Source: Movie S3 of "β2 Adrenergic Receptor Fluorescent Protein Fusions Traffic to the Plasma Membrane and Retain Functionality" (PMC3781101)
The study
The authors fuse seven fluorescent proteins, one at a time, to the intracellular carboxyl end of the mouse β2 adrenergic receptor (β2AR), a G-protein coupled receptor, and test whether the tags alter where the receptor goes in the cell and how it responds to ligand. They use OP 6 cells, a mouse olfactory placode line with long axon-like extensions and numerous filopodia.

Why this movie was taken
It is one of a set of live recordings, one per fusion. A single OP 6 cell transiently expresses β2AR::Teal (cyan; the signal shows where the tagged receptor is) and is exposed to 10 µM isoprenaline, a β2AR agonist. Single-plane spinning disk confocal images (60x oil lens, 440 nm excitation) were taken every 5 min for 20 min; the file has 5 frames. One panel, one channel, no printed clock or scale bar. Whether the first frame precedes the drug or immediately follows it is not stated.

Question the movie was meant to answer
Does the distribution of the tagged receptor in the cell change during exposure to the agonist, and if so, how, where and when?

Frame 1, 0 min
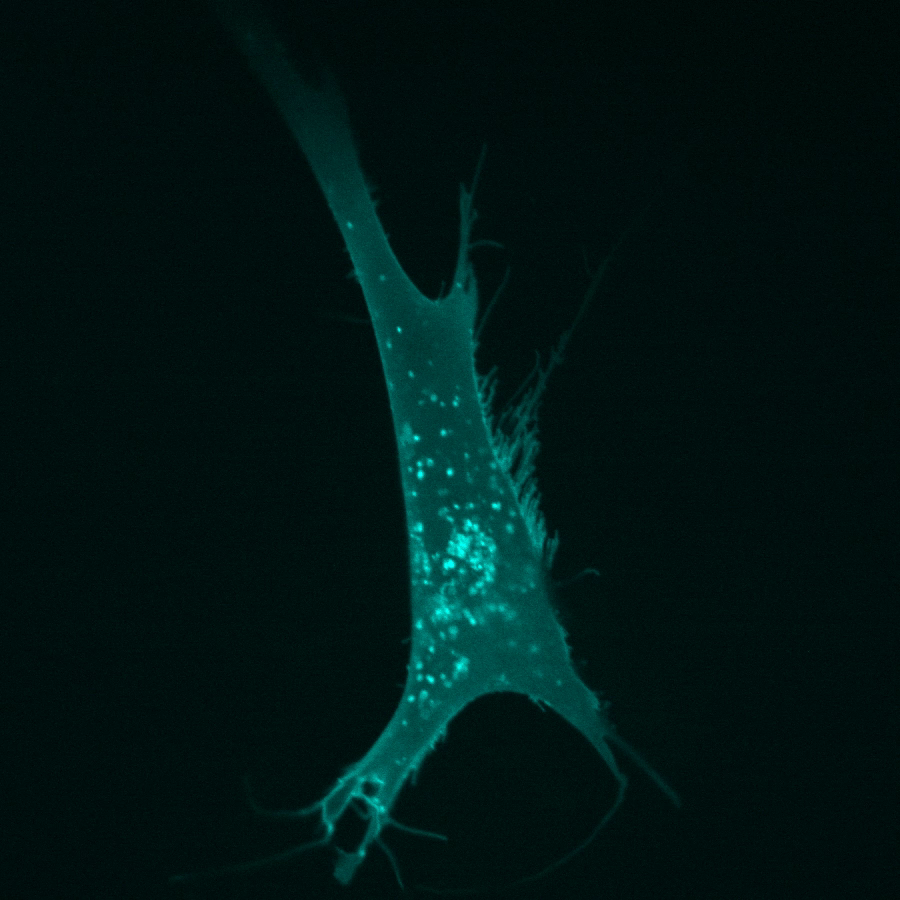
The β2 adrenergic receptor is a seven-pass membrane protein that binds isoprenaline outside the cell and activates Gs, and so cAMP production, inside. In other cells, GRKs then phosphorylate its tail, β-arrestin binds, and clathrin-coated pits carry receptors into early endosomes within minutes, from which many recycle to the surface. Teal sits on that same tail, which also carries sorting signals, so the experiment asks whether tagged receptor still redistributes under agonist.

At 0 min this OP 6 cell already holds receptor in two pools. The surface pool traces the cell margin, the branched process tips and the dense fringe of filopodia, so the fusion reaches the plasma membrane, even far from the cell body. The haze across the body is probably membrane above and below the focal plane, perhaps with some receptor in internal membranes. The second pool fills many bright vesicles, densest in a cluster within the broad cell body and sparser toward the long extension.

These vesicles could be secretory or Golgi cargo from overexpression, constitutively internalized receptor, or lysosomes. If the drug was already present, some could be early agonist-driven endosomes. Vesicles alone therefore cannot demonstrate a response; the informative change would be new puncta accompanied by loss from the margin and filopodia.

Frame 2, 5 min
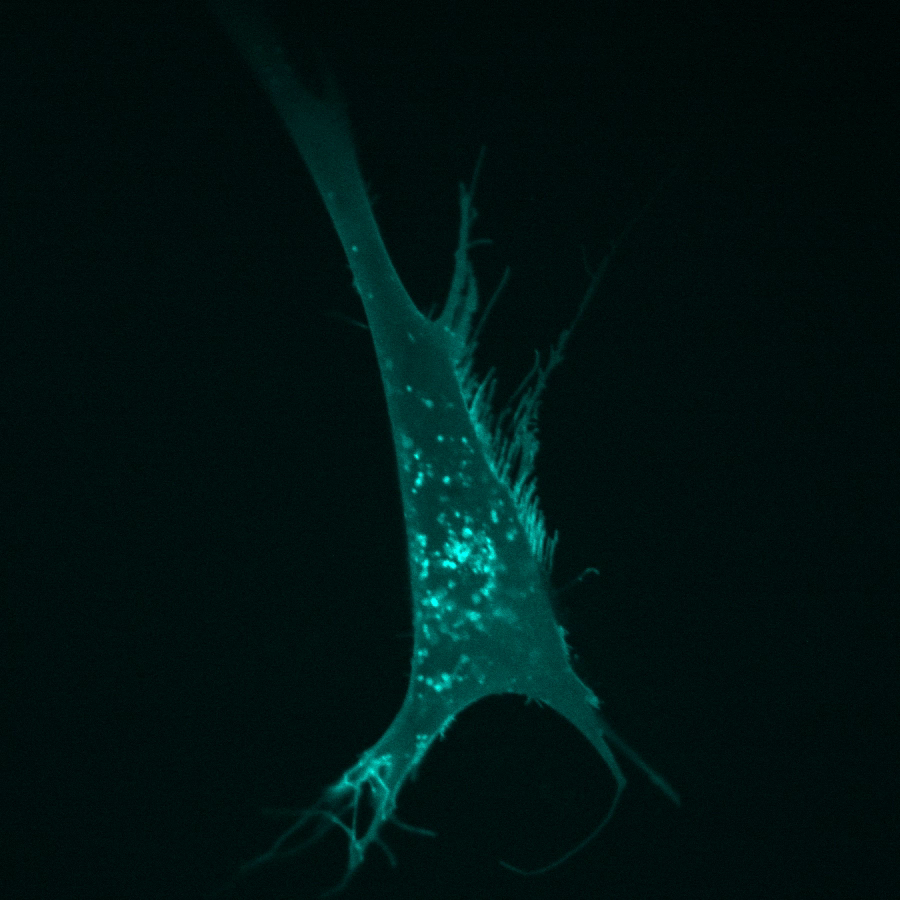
Over these 5 min the cell reshuffles its receptor-carrying vesicles and remodels its edges, with at most a small shift of receptor from surface to interior. The central cluster persists but is rearranged, and the surrounding puncta sit in new positions, consistent with motile endosomes or secretory carriers, probably moved along microtubules. At 5 min intervals individual vesicles cannot be matched with confidence. A few puncta now lie in the neck of the looped process, where there were fewer before; they could be newly internalized receptor, or vesicles that moved in or came into focus.

The filopodia remain well labelled. The diffuse signal over the body, probably mostly surface receptor, dims by about a tenth while the vesicle signal rises slightly. Early endocytosis would do this, but so would bleaching or a focus change, because the whole cell dims by nearly as much.

Meanwhile, the membrane web beside the long extension draws back, leaving labelled filaments that are probably retraction fibres, and the loops at the tip of the other, looped process fold into a tighter tangle. Such actin-driven remodelling may be spontaneous: in the same study an untreated β2AR::GFP cell also reshapes one of its processes. Bright spots at the looped tip may simply be overlapping membrane.

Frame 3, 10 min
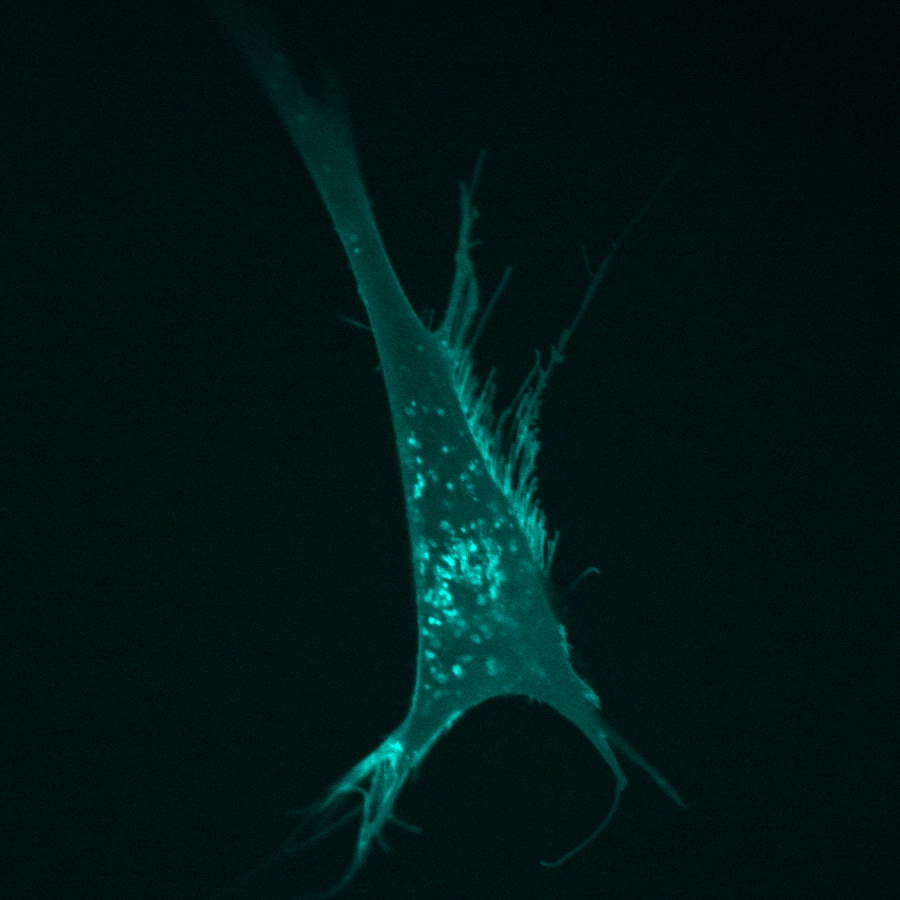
The receptor-carrying vesicles spread into a broader, more crowded field in the middle of the cell body and together hold somewhat more receptor than at 5 min, while surface receptor shows no clear loss. The compact cluster of 5 min has opened into many closely packed, partly elongated or touching profiles, and the group near the looped process has loosened into scattered, blurrier spots. The number of separate puncta barely changes and their total signal rises by roughly a tenth, including toward the long extension. Existing compartments gaining receptor, by fusion with new endocytic vesicles or by delivery from the Golgi, would explain this better than a simple migration toward the centre, but vesicles moving into the plane could look similar. The puncta in the neck of the looped process have mostly gone, so they were transient there and are weak evidence of local internalization.

The filopodial fringe and margin stay well labelled, and the diffuse signal over the body no longer falls. Any endocytosis is therefore either modest or balanced by recycling and delivery of new receptor.

At the looped process, the tangled loops straighten into bundled strands with a bright junction at their base, probably folded membrane under tension. The web beside the long extension draws back further, more slowly than before, and the curved filament on the opposite process shortens or swings out of focus.

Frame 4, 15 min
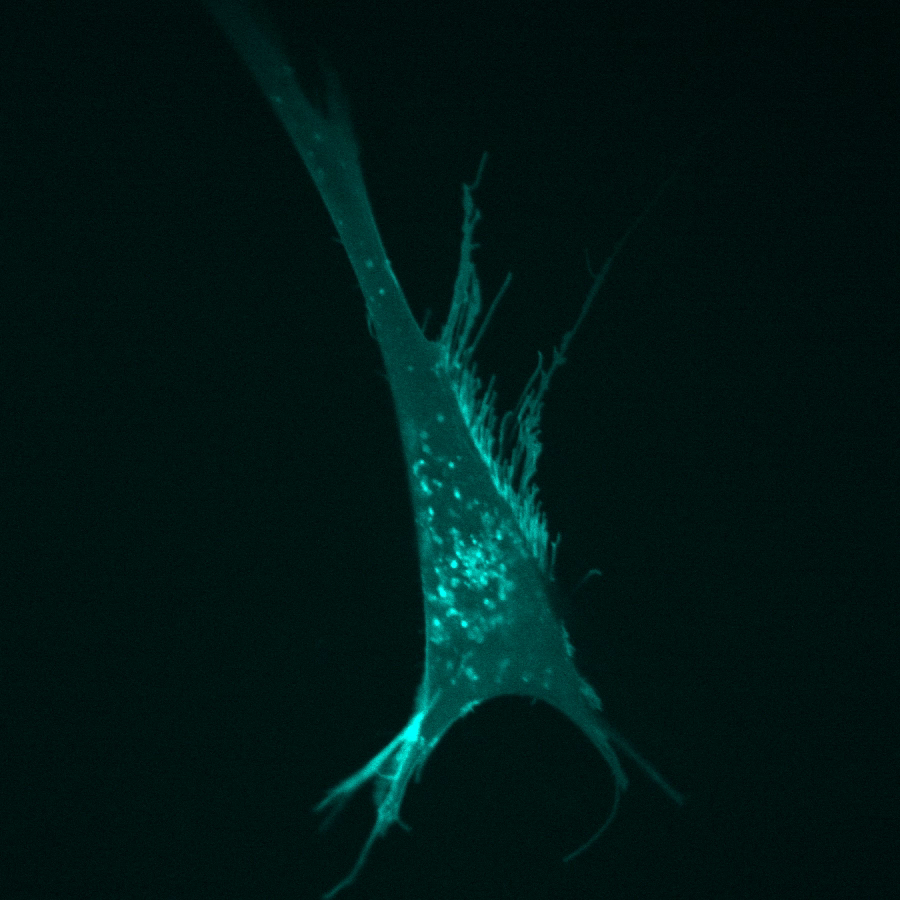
The receptor-carrying vesicles stay concentrated in the cell body but regroup again without a further gain: the crowded field of 10 min gives way to a tighter knot of small puncta with larger, round or elongated ones around it, and the total vesicle signal is about the same. The knot is probably endosomes or Golgi-derived carriers near the microtubule-organizing centre, though no marker identifies them.

The main new feature is in the long extension, where only two or three puncta were visible before and several dim ones now lie along its length. Local endocytosis there, or transport out from the body, would produce them, but a slight focus change could also have revealed them. Dim puncta along the concave edge between the two shorter processes had counterparts earlier and say less.

Filopodia remain strongly labelled. The sector toward the opposite process and the nearby margin look dimmer and softer, but that edge may be tilted out of focus, so this is not good evidence of receptor loss.

The looped process collapses further into two main bundles meeting at a very bright junction. Its footprint shrinks by nearly a fifth while its total receptor signal hardly changes, as expected if receptor-bearing membrane is being folded and stacked there as the process retracts; the brightness need not mean receptor recruitment. The curved filament on the opposite process shortens again.

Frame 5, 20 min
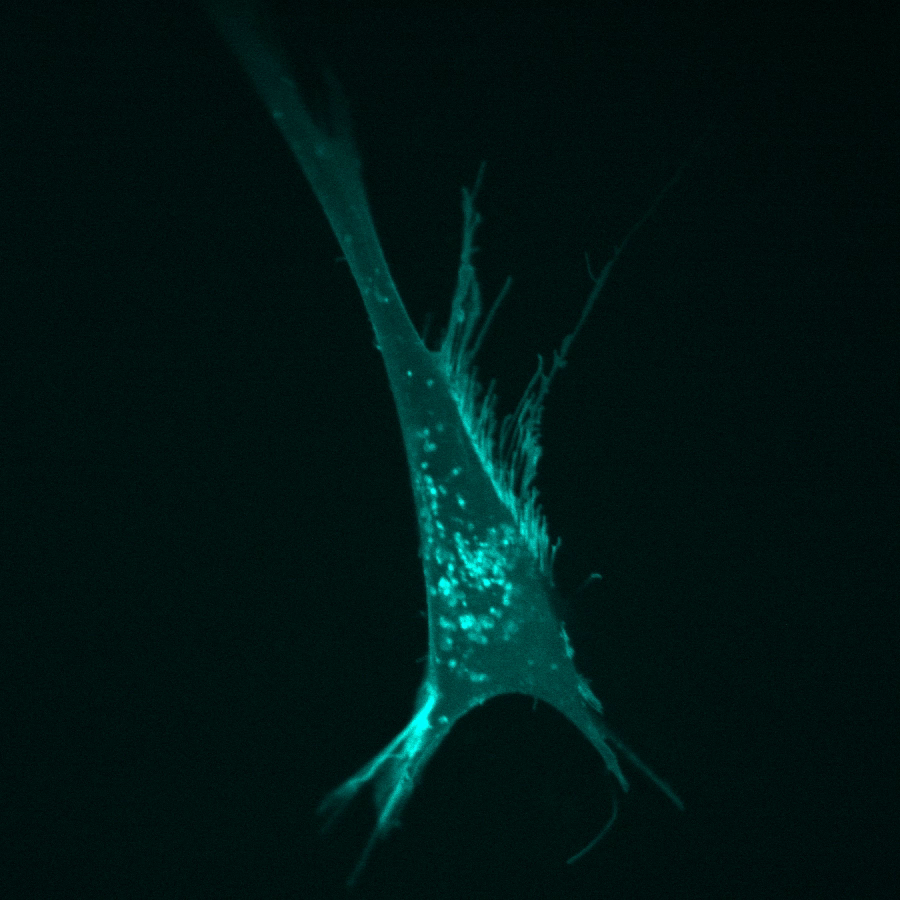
The internal receptor pool makes its largest gain: the knot of 15 min spreads into a brighter, more crowded field, with some vesicles in large clumps and more puncta lining the straight side of the body. Total vesicle signal rises by roughly a fifth to a quarter in 5 min, while the number of separate puncta hardly changes, so existing compartments become brighter or merge. Agonist-driven endocytosis feeding endosomes that fuse or cluster would produce this, and it is the movie's best sign of internalization. Delivery from the Golgi, or vesicles crowding into the plane as the body narrows, could contribute. Several puncta remain in the long extension, so that population has lasted at least 5 min; along the concave edge only a few are left.

Filopodia and margin remain well labelled, and the sector toward the opposite process has regained its brightness, so its dimming at 15 min was not receptor loss. Any transfer from the surface is therefore partial, or is offset by recycling and new delivery. An untreated β2AR::GFP cell in the same study shows no such vesicle gain over 20 min, which favours a drug effect, but it is one cell with a different tag.

The looped process keeps retracting: its thin tip shortens and blurs, perhaps lifting from the substrate, while its bright junction lengthens along the bundles and shifts toward the body, consistent with folded membrane. The curved filament on the opposite process now looks separated from the process tip, either broken or partly out of focus.

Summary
Β2AR is a surface receptor that signals through Gs. In other cells, agonist drives it via arrestin and clathrin into endosomes; in HEK293 cells surface receptor halves in about 12 min, and about half of the internalized receptor can return within 15 min of adding an antagonist (PMC2569931). In this OP 6 cell, β2AR::Teal already occupied both plasma membrane and many vesicles at 0 min, so the starting internal pool cannot be attributed to the drug. The vesicles then regrouped at every interval: a rearranged cluster at 5 min, a broader field at 10 min, a tighter knot at 15 min, and a fuller, clumped field at 20 min. Beneath this regrouping the pool grew in steps: slightly by 5 min, a little more by 10 min, level to 15 min, and most strongly by 20 min, ending a third to two thirds above its start depending on how it is measured. The number of puncta changed little, so each compartment held more receptor or several merged. Several puncta also appeared in the long extension at 15 min and persisted at 20 min. Margin and filopodia stayed labelled throughout.

The cell also contracted, its body covering about a tenth less area by 20 min. The web beside the long extension withdrew, fastest in the first 10 min, leaving labelled filaments. The looped process collapsed from open loops at 0 min into bundles by 10 min, and its bright junction moved toward the body through 20 min, probably as retracting membrane folded and stacked.

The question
Yes, the distribution changes. Vesicles in the central body hold a rising share of the receptor, about 15% of the signal over the body at 0 min and 26% at 20 min, with the largest rise between 15 and 20 min. Whole-cell signal drops about 8% in the first 5 min and is then level, so receptor is redistributed rather than gained. This is compatible with agonist-driven internalization, and an untreated β2AR::GFP cell in the same study shows no such rise (about 12% to 11%). Transfer from the surface is not shown directly: the diffuse signal dims by about a tenth in the first 5 min, which bleaching or focus could explain, then stays level, and margin and filopodia show no convincing loss. The bright looped process is better explained by folding, because its total receptor signal falls slightly while its footprint shrinks by a third. Vesicles at 0 min, uncertain drug timing, a single plane and an untreated comparison of one cell with another tag keep the cause probable rather than proven.

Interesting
1. The looped process collapses while the opposite process largely holds its position, although its curved filament shortens after 5 min. Local loss of adhesion or raised contractility could explain this; cAMP signalling might contribute. An untreated cell in the study also reshapes a process, so the drug may not be needed. The retraction is clear, its cause unknown. Test vehicle and antagonist controls in many cells, with adhesion and actin markers.

2. Filopodia stay strongly labelled, and the fringe looks denser along the edge where the web withdrew. Receptor there may be poorly internalized or quickly replaced, and some filaments may be retraction fibres. Persistence is clear; the mechanism is a guess. Photobleach filopodia to measure replacement, and image clathrin and arrestin there.

3. The pool grows mainly by brighter central compartments, and the body sector toward the opposite process stays sparse. In a β2AR::mCerulean3 cell of the same study, many new small puncta instead appear far out in the processes by 10 min; here only the long extension gains a few. Rapid transport to a central endosome, or Golgi delivery, could explain the difference, and the nucleus, microtubule polarity or the focal plane could explain the sparse sector. I am fairly confident of the pattern, not its cause. Label surface receptor with an antibody before the drug, and take z-stacks with nuclear, microtubule and Rab5, Rab11, Golgi and lysosome markers.

